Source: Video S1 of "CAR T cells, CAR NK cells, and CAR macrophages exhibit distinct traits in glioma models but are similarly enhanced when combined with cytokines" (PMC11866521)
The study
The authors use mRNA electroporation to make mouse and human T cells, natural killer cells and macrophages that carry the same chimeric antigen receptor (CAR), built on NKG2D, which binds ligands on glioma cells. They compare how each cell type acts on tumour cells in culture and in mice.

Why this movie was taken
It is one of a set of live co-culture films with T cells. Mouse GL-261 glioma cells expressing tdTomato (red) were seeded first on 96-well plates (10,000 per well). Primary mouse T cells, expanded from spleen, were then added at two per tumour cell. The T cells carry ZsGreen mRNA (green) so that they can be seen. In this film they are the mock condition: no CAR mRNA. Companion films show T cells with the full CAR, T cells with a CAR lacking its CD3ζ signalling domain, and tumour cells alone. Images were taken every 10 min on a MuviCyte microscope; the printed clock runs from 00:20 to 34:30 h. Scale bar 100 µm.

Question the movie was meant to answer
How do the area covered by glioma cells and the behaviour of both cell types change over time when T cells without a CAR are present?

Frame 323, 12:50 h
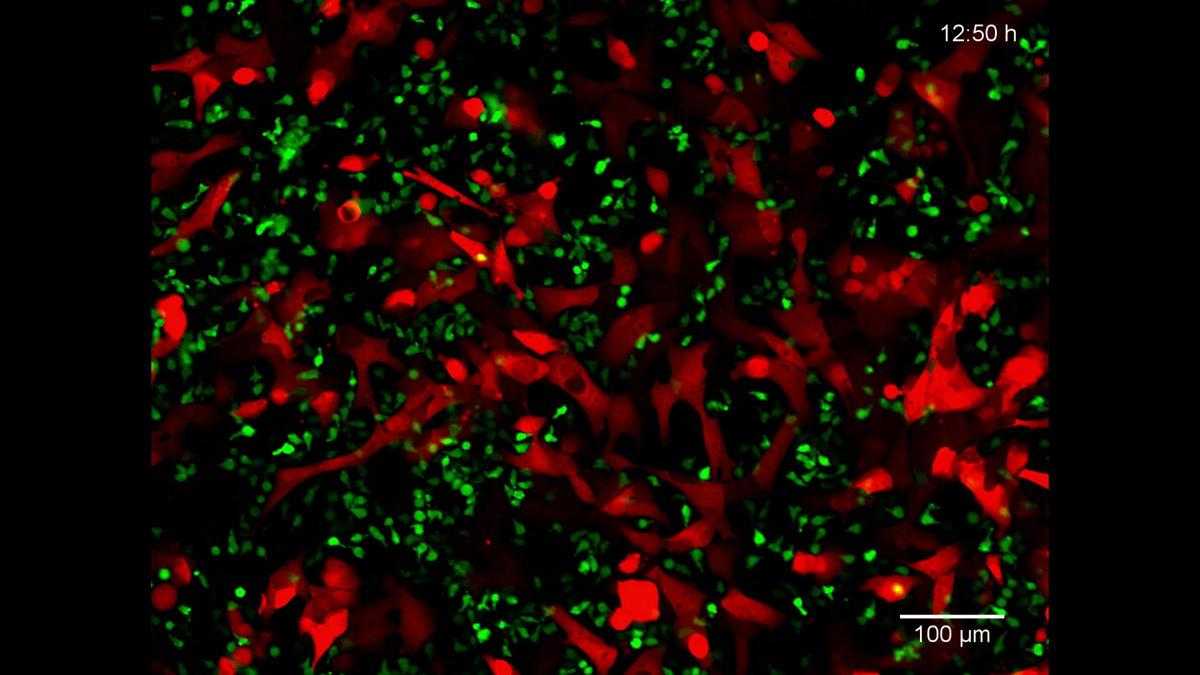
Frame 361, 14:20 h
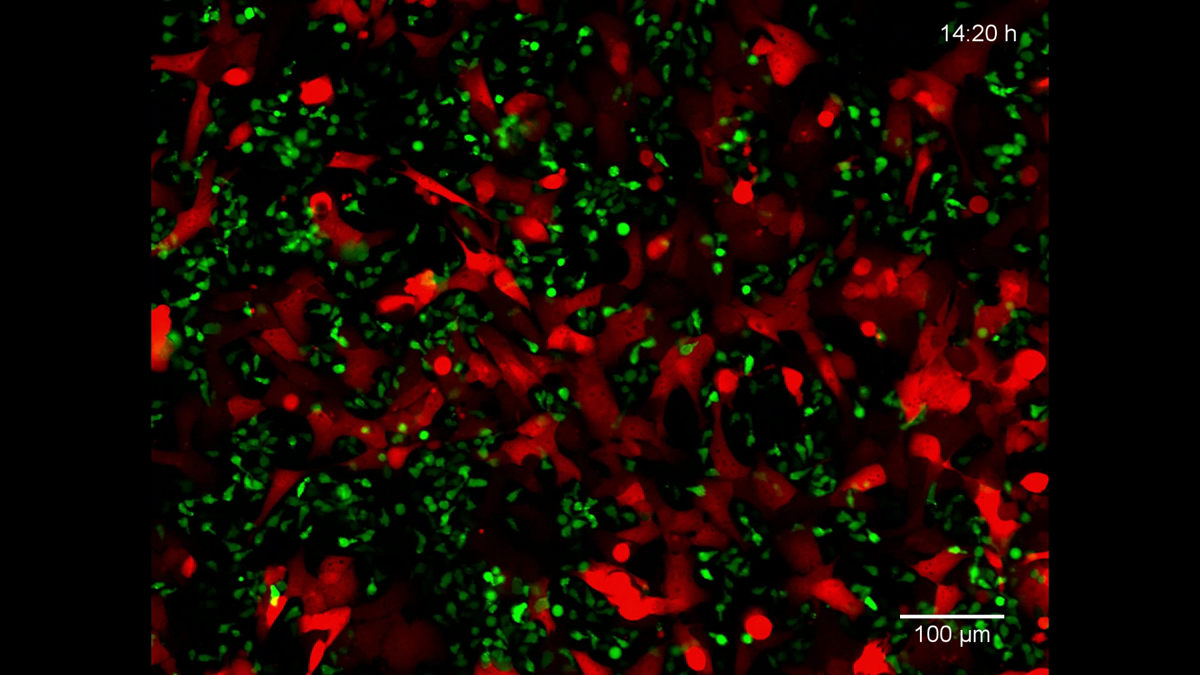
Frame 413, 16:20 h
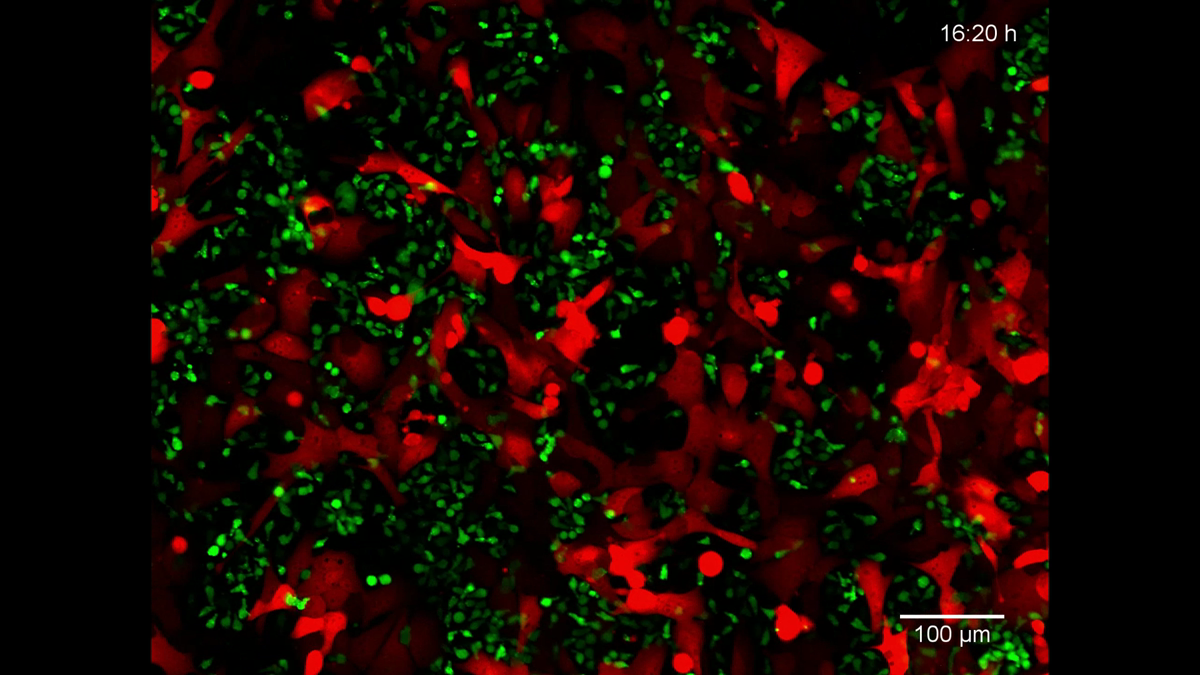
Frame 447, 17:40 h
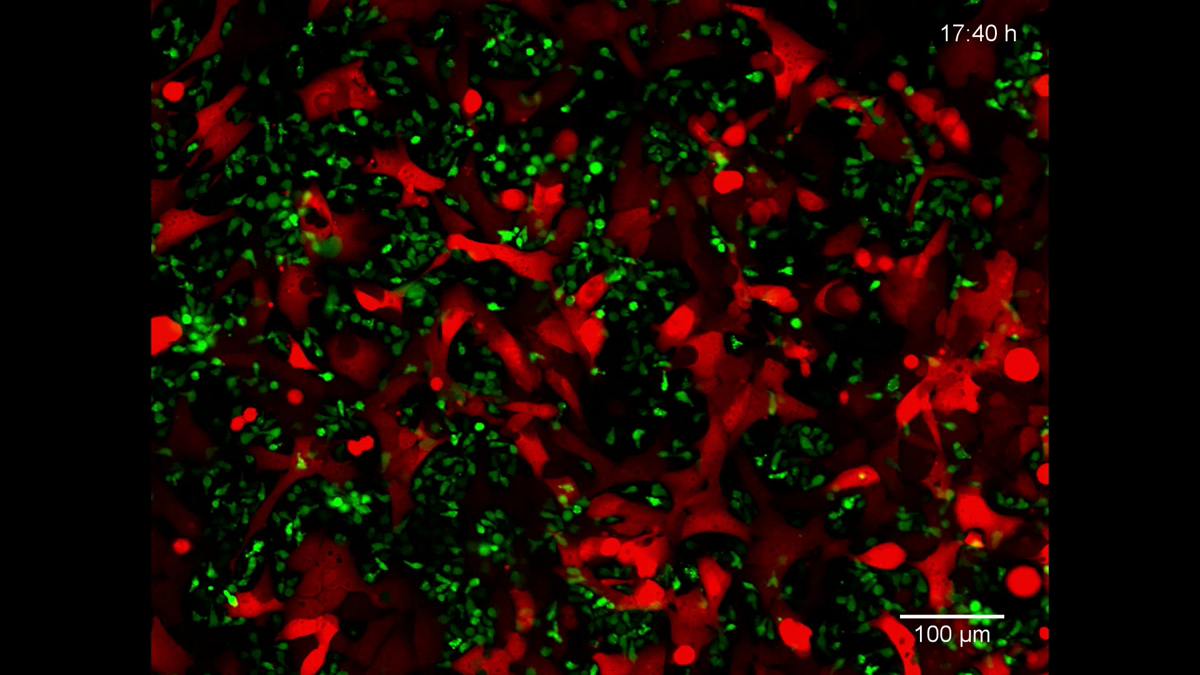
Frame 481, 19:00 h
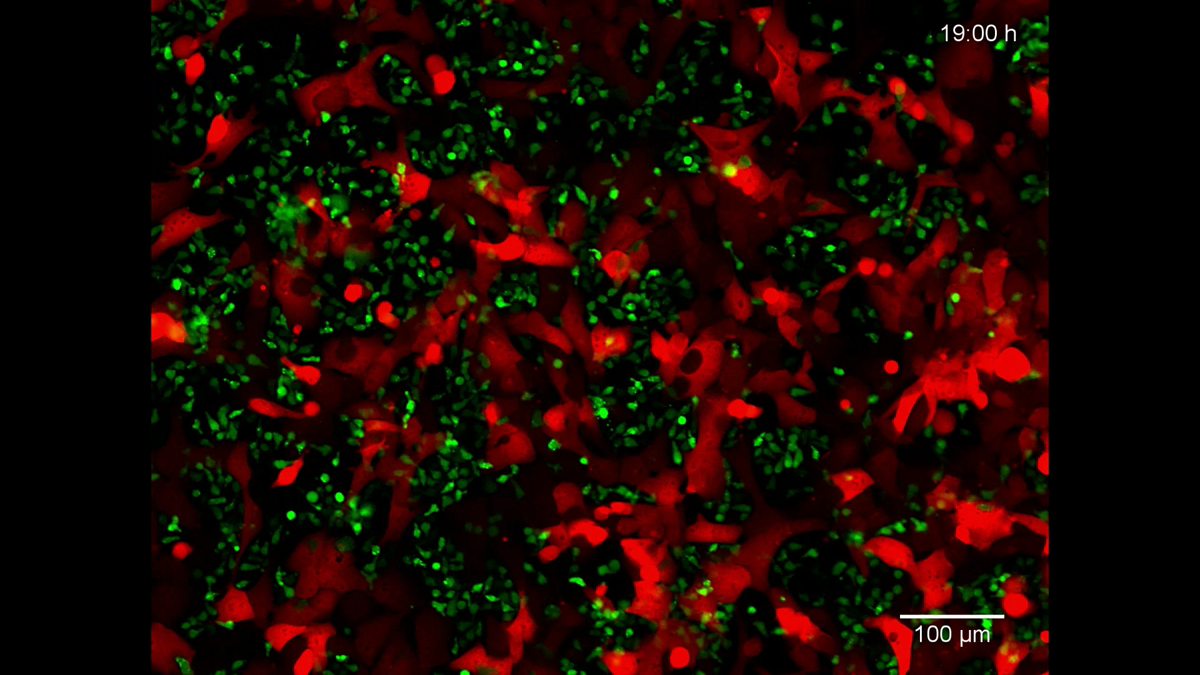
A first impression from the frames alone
Possible delayed death of a glioma cell after a focal T-cell contact. Seen: the upper arch fragment recoils into a compact body at about 14:00 h. At about 14:50 h a two-lobed tumour body lies at nearly the same place, with a ZsGreen-bright cell apposed to it and overlapping signal. Smooth spheres lie there at 15:50 and 16:20 h, then a chain of beads at 16:50 h and small ragged pieces at 17:40 h. Note 9 called this death T-cell-independent because few T cells were close when it fragmented, but the contact about two hours earlier was not considered. Inference: if this is one cell, it is the best candidate in the film for CAR-independent, delayed killing. Caution: Note 8 reports flattening of neighbouring bodies from 15:40 h, so the beading sphere may be a different cell, and earlier beaded cells recovered.

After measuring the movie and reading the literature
Apparent killed cancer cell was probably dividing
A brain-tumour cell that seemed to be touched by a T cell and then break up two hours later is really two neighbouring cells: the touched one flattened out again, and the other, which probably divided, rounded up, split in two, bubbled for about 40 minutes and spread out.

What cannot be tested comes first. These films carry no DNA, caspase or leakage dye, so division and death are judged by shape and later fate, and the effect of contact is untested.

The first reader saw a tumour body touched by a T cell at 14:50 h and beads nearby at 16:50 h, and asked if this was one cell dying late. It warned that two cells might be involved. That warning was right.

At ten-minute steps two tumour cells lie side by side. The first recoils at 14:00 h and is overlapped by one bright T cell at 14:50 h, in 1 of 11 sampled frames. It then flattens, its bright compact area falling from 423 to 69 px between 15:30 and 16:00 h, and it is still present at 17:20 h. The contacted cell did not break up.

The second starts as a spindle. It rounds from 15:40 h, is a sphere 20.7 px across at 16:20 h, and two bodies of 16.0 and 15.3 px at 16:30 h. They bead from 16:50 to 17:20 h without loss of bright area in that time, and the products spread by 18:40 h. Division is the inference. Apparent volume after the split is 13-27% below the sphere's.

To see whether beading means death, I scored 27 detector events in shuffled, red-only strips, partly blind. With tumour cells alone, 9 of 10 blebbed and 9 of 10 respread. In the mock film 6 of 17 blebbed; 12 respread, 3 were unclear and 2 stayed compact. Of 15 blebbing events, 14 respread. Against my reading, this cell blebbed longest (4 frames; the next was 3), one mock event blebbed among T cells and stayed compact, and one CAR-film cell split and then broke up. So splitting alone does not prove survival; respreading does. A dim T cell also overlay the spindle before it rounded, but touch is common: 25% of 1,408 object-frames. Later death of its lower daughter is not excluded, because its identity is uncertain after 21:00 h.

The paper says mock T cells did not change confluence, and Figure 1G agrees. Figures 1J and S2G plot roughly 13% mock killing at 8:1 and 2% at 1:2, so rare CAR-independent killing is possible; this cell is not evidence for it. The nearest opened paper, PMC4444126, reports blebbing around mitotic exit even in sham-treated cells.

Verdict: the images are real, but the link between the two cells is wrong, and delayed death of the contacted cell is refuted for this one case. Whether other cells in the film die after contact was not counted.

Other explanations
1. Delayed death of the contacted cell (original reading): under 2%. A and B are visible together 14:50-16:20 and A respreads.

2. Death of cell B after its own contact: about 3%. For: a dim, probably out-of-focus T cell overlies the upper end of spindle B at 14:40-15:10 (57, 20, 25, 60 px; 6 px at 15:20), and green lies near it to about 16:10 by eye. Against: products respread. Touch is common: 356 of 1,408 compact bright red object-frames (25%) at 13:20-18:50; these are repeated frames of the same objects, not independent cells.

3. Division made abnormal, or blebbing lengthened by sublethal damage: about 7%, may coexist with division. For: longest bleb of 27. Against: blebbing is not more frequent with T cells (6 of 17 mock, 9 of 10 tumour alone). Untested: no damage reporter, and contact history of the other events was not tracked.

4. Later loss of B's lower daughter: T cells crowd it at 20:20-21:00 and it shrinks to a small ball; probably the same body is spindle-shaped at 26:50. Identity after 21:00 is uncertain, so late death of this daughter is not excluded.

5. Cell A's recoil and lobing is itself a division: about 60%, unsettled.

6. Video artefact: under 1%.

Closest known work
Nearest opened: PMC4444126 (by search words). Dividing cells bleb at metaphase exit under electric fields, and sham-treated cells also bleb, less often and resolving faster. Same: blebbing around division. Differs: stressor, cell lines, no T cells.

PMC8410835 (opened by search words): CTL give reversible sublethal hits to solid-tumour cells, damage half-life about 57 min, serial hits kill. Same: contact with survival possible. Differs: antigen-specific CTL with damage reporters; no hit is shown here.

PMC4807848 (opened by search words): models surface excess of rounded cells, including in mitosis, as bleb-like protrusions.

PMC7386628 (abstract only): models delayed-onset multiple-hit killing.

Left as new: nothing claimed beyond an instance of GL-261 blebbing around probable division.

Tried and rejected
First tumour-alone count discarded because a frame filter kept only 50 frames; redone with 205. One four-movie run returned nothing. Detector hits are candidates, not exhaustive: several CAR-delta and CAR hits are false, so the films are not compared as rates. My earlier phrase that blebbing is seen in "at least 4 of 10" tumour-alone events is replaced by the 27-event scoring, 9 of 10; that scoring counts 3 or more bodies in any frame and is lenient. Green threshold 70 missed dim contacts on B, so a lower one was run with a coarse mask. In the CAR film red-covered area fell from 5.8% to 0.7%, showing that real loss is visible by this kind of measure.

